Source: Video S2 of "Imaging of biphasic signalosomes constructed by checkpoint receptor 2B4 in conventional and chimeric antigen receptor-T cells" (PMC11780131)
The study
The authors image the co-signaling receptor 2B4 in T cells, and chimeric antigen receptors (CARs) carrying its cytoplasmic tail, and test how these receptors signal and affect T cell responses. A glass-supported lipid bilayer (SLB) carrying purified proteins stands in for the target cell.

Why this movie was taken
It is the first look at the new CAR, 2B4.ζ-CAR: an anti-human CD19 binding fragment, IgG4 hinge, CD28 transmembrane domain, and the cytoplasmic parts of 2B4 and CD3ζ. Mouse (C57BL/6) splenic CD3+ T cells were stimulated, retrovirally transduced with the EGFP-tagged CAR and plated on an SLB containing mouse ICAM-1 (adhesion ligand) and human CD19 (CAR ligand). Green is the CAR-EGFP. TIRF microscopy shows only fluorescence close to the bilayer. Single panel, one frame every 2.5 s, printed clock 0 to 300 s. Scale bar 5 µm. No panel without CD19 is included.

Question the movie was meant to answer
How is the CAR distributed where the T cell contacts the CD19 bilayer, and does that distribution change over time?

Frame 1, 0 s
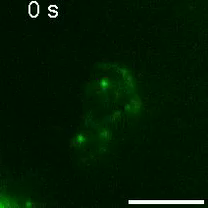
A mouse T cell is in the first stages of meeting an artificial target: the bilayer offers ICAM-1, which the integrin LFA-1 grips so the cell can hold on and spread, and human CD19, which the CAR's antibody fragment binds. Because CD19 normally diffuses in such a bilayer, bound CARs can be gathered together. In T cell receptors and other CARs, ligand-driven microclusters recruit kinases that phosphorylate the CD3ζ ITAMs and are then often carried inward by actin flow. The 2B4 tail adds tyrosine motifs that, in the native receptor, bind SAP-family adaptors. EGFP reports only where the CAR is, not whether it is signaling.

At clock 0 s the cell has a small, uneven contact, roughly 4 by 6–7 µm, so it is probably still landing or spreading. Most CAR near the bilayer is faint, with a dim arc along one edge where membrane is probably pressed close. Two compact, bright spots and several weaker patches already stand out, so the CAR is not uniform, yet no central accumulation has formed. The spots may be early CD19-bound microclusters, but CAR-carrying vesicles or membrane protrusions touching down would look similar. A second cell lies at the corner of the field. Whether new clusters appear and move together will help separate these possibilities.

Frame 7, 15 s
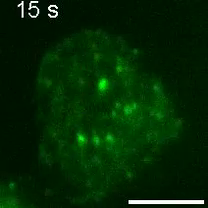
The T cell is spreading fast over the bilayer: its contact grows from about 4 by 6–7 µm to roughly 10 by 11 µm, with edges advancing about 2–3 µm in 15 s. Such speed suggests actin-driven protrusion with LFA-1 gripping ICAM-1, though neither is labeled. Around 5–7 s, a thin CAR-bearing rim curved around a dark gap on the lower side, and the gap then filled. The leading membrane apparently touched down first, and the membrane behind it settled within TIRF range afterward.

The original bright spots hardly moved while the edge ran past them. They brightened and were joined by neighboring puncta, and fainter ones dot the newly formed periphery. Staying put while growing fits CAR microclusters held by CD19 and gathering more receptor, and makes roaming vesicles less likely, although closer membrane apposition could add to the brightening. Clusters are not yet traveling inward, so assembly here precedes any central sorting.

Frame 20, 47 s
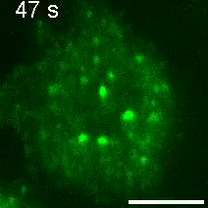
The CAR microclusters now coarsen, with neighbors fusing into brighter ones even as newly formed ones raise the total number. Two puncta in the lower row draw together and become one spot by 30 s. The loose group right of the middle compacts into a single bright cluster by about 37 s, and a small satellite merges into it by 47 s. Actin flow probably helps push the clusters together, while CD19 binding keeps CAR in them; diffusion and continuing receptor capture could also contribute.

Slow inward movement is also starting in places: a small punctum and the bright cluster beside it shift about 0.7 and 0.5 µm toward the middle, while the lower-left cluster hardly moves. The major clusters remain separate, with no central accumulation yet.

Meanwhile, the cell finishes its rapid spreading: the contact grows from about 75 µm² at 15 s to about 105 µm² by 20–25 s, then nearly levels off with a more irregular edge. The upper-left margin advances until about 25 s and then pulls back, while other parts extend. New or brighter puncta nearer the periphery suggest that clusters are still forming in the freshly contacted membrane.

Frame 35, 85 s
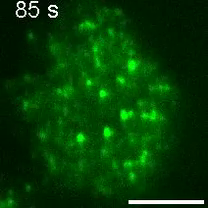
The T cell is now in a second round of CAR clustering, mostly in the outer half of the contact. Several new or much brighter clusters appear near the top, along the right side and at the lower right, mainly after about 65 s. The contact has stopped expanding and its left margin pulls back, so spreading alone does not explain the added clusters; more CAR is probably being captured by CD19, though tighter apposition may contribute.

Several clusters creep inward: the upper-right one brightens as it moves about 0.6 µm, and one of the lower pair moves a similar distance, mostly after 72 s. Some outer clusters stretch roughly along the radius, as expected if actin flow drags them. Yet the lower-left cluster stays put and another slides sideways, so transport is uneven.

Coarsening is not one-way: the large right-hand cluster becomes two-lobed by 80 s, through partial splitting or arrival of a neighbor. The middle still has no dominant accumulation.

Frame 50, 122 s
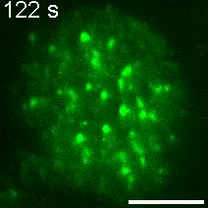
Inward transport of CAR microclusters is now clearer and depends on position. Outer clusters converge from several sides: the two at the top move about 0.8 µm in 37 s, and those at the upper right, far left and bottom about 0.5 µm. The lower-left and near-central clusters barely shift. Roughly 1 µm/min at the periphery, fading inward, fits coupling to retrograde actin flow, which in other T cell synapses is fastest near the edge, though actin is unlabeled here.

The clusters also remodel as they travel. The top arc condenses into one compact spot by about 110 s, and the two-lobed right-hand cluster becomes single again, so its split was temporary. At the lower right, CAR lines up in a radial streak about 2 µm long after 110 s, probably clusters being drawn out or following one another along the flow.

The upper-right margin spreads again, and its new membrane is still nearly cluster-free. No single central accumulation has formed.

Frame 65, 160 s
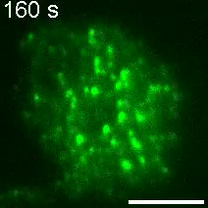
The CAR microclusters keep moving inward, but they gather around the middle of the contact instead of piling up there. A small cluster right of center travels about 1.3 µm toward the bright one beside it (roughly 2 µm/min), and one from the lower side moves about 1 µm. The lower-left cluster and its near-central neighbor stay put. By 155–160 s, clusters loosely surround a cluster-poor center, perhaps because inward actin flow weakens there. The diffuse CAR signal in this center is about as strong as across most of the contact, so it lacks clusters but has probably not lifted off the bilayer.

Remodeling goes both ways. The top cluster stretches into a dimmer radial streak from about 147 s, as expected under uneven drag, while the lower-right streak breaks into beads. Clusters at the bottom and right compact into single spots. One cluster slides sideways about 0.6 µm, mostly after 147 s, nearly meeting a small neighbor, so transport is not purely radial.

The upper-right margin retracts, undoing its recent spread, while a faint, cluster-poor sheet extends at the upper left: the edge is still exploring.

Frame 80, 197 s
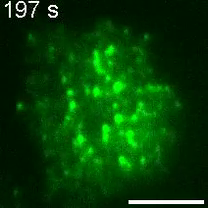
The CAR clusters are now mostly consolidating as they travel, with neighbors joining around a cluster-poor area that now lies slightly left of the middle. The upper-right group fuses by about 172 s and rounds into one large spot, moving roughly 0.6 µm inward. The inner part of the top streak seems to feed the streak ahead of it, which lengthens to about 1.5 µm by 180 s. Below the center, a small cluster slides beside its neighbor and links with it by 190 s. Actin flow probably funnels clusters along shared paths; the opposite happens on the left, where a streak separates into two spots.

The near-central and lower-left clusters still hardly move, so CAR is not reaching one central pool.

Transport also reverses at the edge. The far-left cluster, which had moved inward and then paused, shifts more than 1 µm outward after about 187 s as the neighboring margin retracts and re-extends, so it is probably tied to moving edge membrane. The outer bead of the top streak slips sideways and fades after 180 s, faster than the other clusters, perhaps for the same reason, since a faint upper-left sheet advances and withdraws there.

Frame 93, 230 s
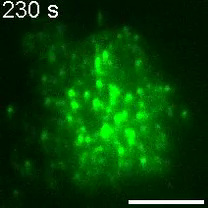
The T cell is now drawing its CAR microclusters into a tighter group of a few large ones near the middle. The cluster above left of center moves about 0.75 µm inward, the bottom one about 0.7 µm, and a small one from the right about 0.7 µm, ahead of a fading radial streak. At 1–1.5 µm/min, this still fits actin-driven transport.

Incoming clusters join or compact: a pair right of center fuses by about 225 s, and the elongated cluster below center rounds into a large, bright spot by 215 s and stays that way. The upper-right spot stretches inward, as if unevenly pulled. Meanwhile, the lower-left cluster breaks into smaller spots in place, so CAR is not simply accumulating everywhere.

The cluster-poor center described earlier is filling in, leaving a dark area mainly on its left. Collection toward the center is therefore slow and incomplete, with several separate clusters rather than one pool.

The edge now loses ground overall, with the contact shrinking by about a tenth to roughly 93 µm². The far-left cluster goes on moving outward and by about 222–230 s sits beyond the receding margin, probably in a retraction fiber or shed membrane. A thin, probably filopodial protrusion appears at the top.

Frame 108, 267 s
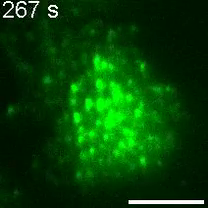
The T cell is now forming a dominant CAR accumulation near the middle of its contact. The two largest central clusters, separate at 230 s, bridge abruptly between 237 and 240 s and become one bright, elongated patch. They hardly approach each other before joining; the gap fills with CAR, and the lower part then moves inward by only about 0.3–0.5 µm. The patch stays together, which fits CD19-bound clusters pressed into one another by inward actin flow, though CAR arriving between them could also have joined them.

Smaller mergers feed the same trend. A left-hand pair converges and becomes one spot by 255 s, and the top streak shortens and joins its neighbor, which has moved about 0.6 µm inward. The cluster left of center that came inward by 230 s now slows and enlarges. Around 250–255 s the central clusters almost bridge, but they separate again by 267 s; closer membrane apposition may have briefly brightened the area between them.

Sorting remains incomplete: many clusters still surround the central patch, the lower-left ones linger, and the lower-right cluster becomes more lobed.

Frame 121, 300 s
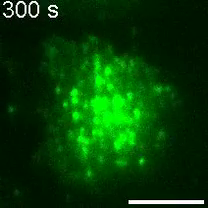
The T cell finishes its first five minutes by packing CAR into a central assembly of large, closely apposed clusters. The cluster left of center, drawn in earlier, is joined by its outer neighbor: the two bridge by about 277–285 s and compact into one patch by 295–300 s. The cluster above right of center moves about 0.6 µm inward and leaves its outer tail behind as a separate spot, as if drag had pulled loosely held CAR away. These two now almost touch the broadening central patch, forming an assembly roughly 2.5 by 2 µm, though saturated signal may hide remaining gaps.

The whole contact tightens too, shrinking from about 88 to 77 µm². Total CAR signal near the bilayer does not rise meanwhile, so CAR is probably being redistributed rather than newly delivered. In TCR-driven synapses of mouse T cells, a similar contraction depends on myosin IIA [PMC3421155]; myosin is unlabeled here.

Feeding from outside continues. The top cluster draws into a thin radial streak leading inward, and the lower-right group gathers into a lobed mass. Left-side spots pair up, but stay peripheral.

CAR therefore changes from scattered microclusters to central enrichment, probably through CD19 binding plus actin-driven transport, without fully resolving into one compact pool. This distribution alone cannot show CD19 dependence or signaling.

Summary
A CAR T cell grips ICAM-1, probably through LFA-1, and its CAR can bind mobile CD19, so receptors can be gathered into clusters and moved. At 0 s this cell has a small contact with two bright CAR spots. By 15 s it has spread to about 10 by 11 µm, and by 20–25 s to about 105 µm², while the spots brighten. Neighboring microclusters fuse by 47 s, and a second round of clusters appears in the outer contact after about 65 s. Some clusters creep inward within the first minute; from about 85 s many do, at roughly 1–2 µm/min, probably drawn by actin flow (unlabeled), while others stay put. This is at or below the 1.5–5.6 µm/min reported for T cell receptor microclusters [PMC3421155]. Clusters surround a cluster-poor center around 160 s, and most of it fills by 230 s. The largest central pair joins at about 240 s, and by 300 s a central assembly of about 2.5 by 2 µm has formed, with separate clusters around it. Meanwhile, the contact shrinks from nearly 120 µm² at 110–120 s to 77 µm². Total CAR signal near the bilayer stays within about 10% of its level at 120 s, so redistribution, not added CAR, probably builds the center, though saturation limits this comparison. EGFP shows where the CAR is, not whether it signals.

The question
The CAR is concentrated in discrete microclusters over a dimmer background, and this pattern changes strongly with time. Few clusters are present at 0 s; scattered, growing ones at 47 s; many, some radially stretched, around a cluster-poor center at 160 s; a tighter group at 230 s; and central enrichment with leftover satellites at 300 s. The movie answers the descriptive question clearly for this one cell. It answers only partly whether a single compact central pool forms, since saturation may hide gaps and recording stops at 300 s. It cannot show that CD19 drives clustering, that actin moves the clusters, or that other cells behave alike.

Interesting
1. Some CAR clusters appear anchored while others travel. The lower-left spot keeps its place from 0 to 300 s, even while shedding smaller spots, and spots near the right margin and at the lower right shift less than about 0.1 µm from 85 to 300 s. They may be weakly coupled to actin or held by immobile CD19. Confidence is high that they stay in place and low about why. Track clusters with labeled CD19 and F-actin, and bleach CD19 to test its mobility.

2. The T cell may leave CAR-bearing material behind. The far-left cluster moves inward until about 160 s, is carried roughly 2 µm outward after 187 s, and then sits beyond the receding left margin, nearly still, to 300 s. It could be in a retraction fiber or a shed vesicle. Confidence is moderate that it came from the cell and low about its nature. Add a membrane dye and look for CAR after removing cells.

3. A radial streak at the top recurs along nearly the same line from about 85 to 300 s, suggesting a preferred transport path. Confidence is moderate. Image actin and microtubules together, then inhibit each.

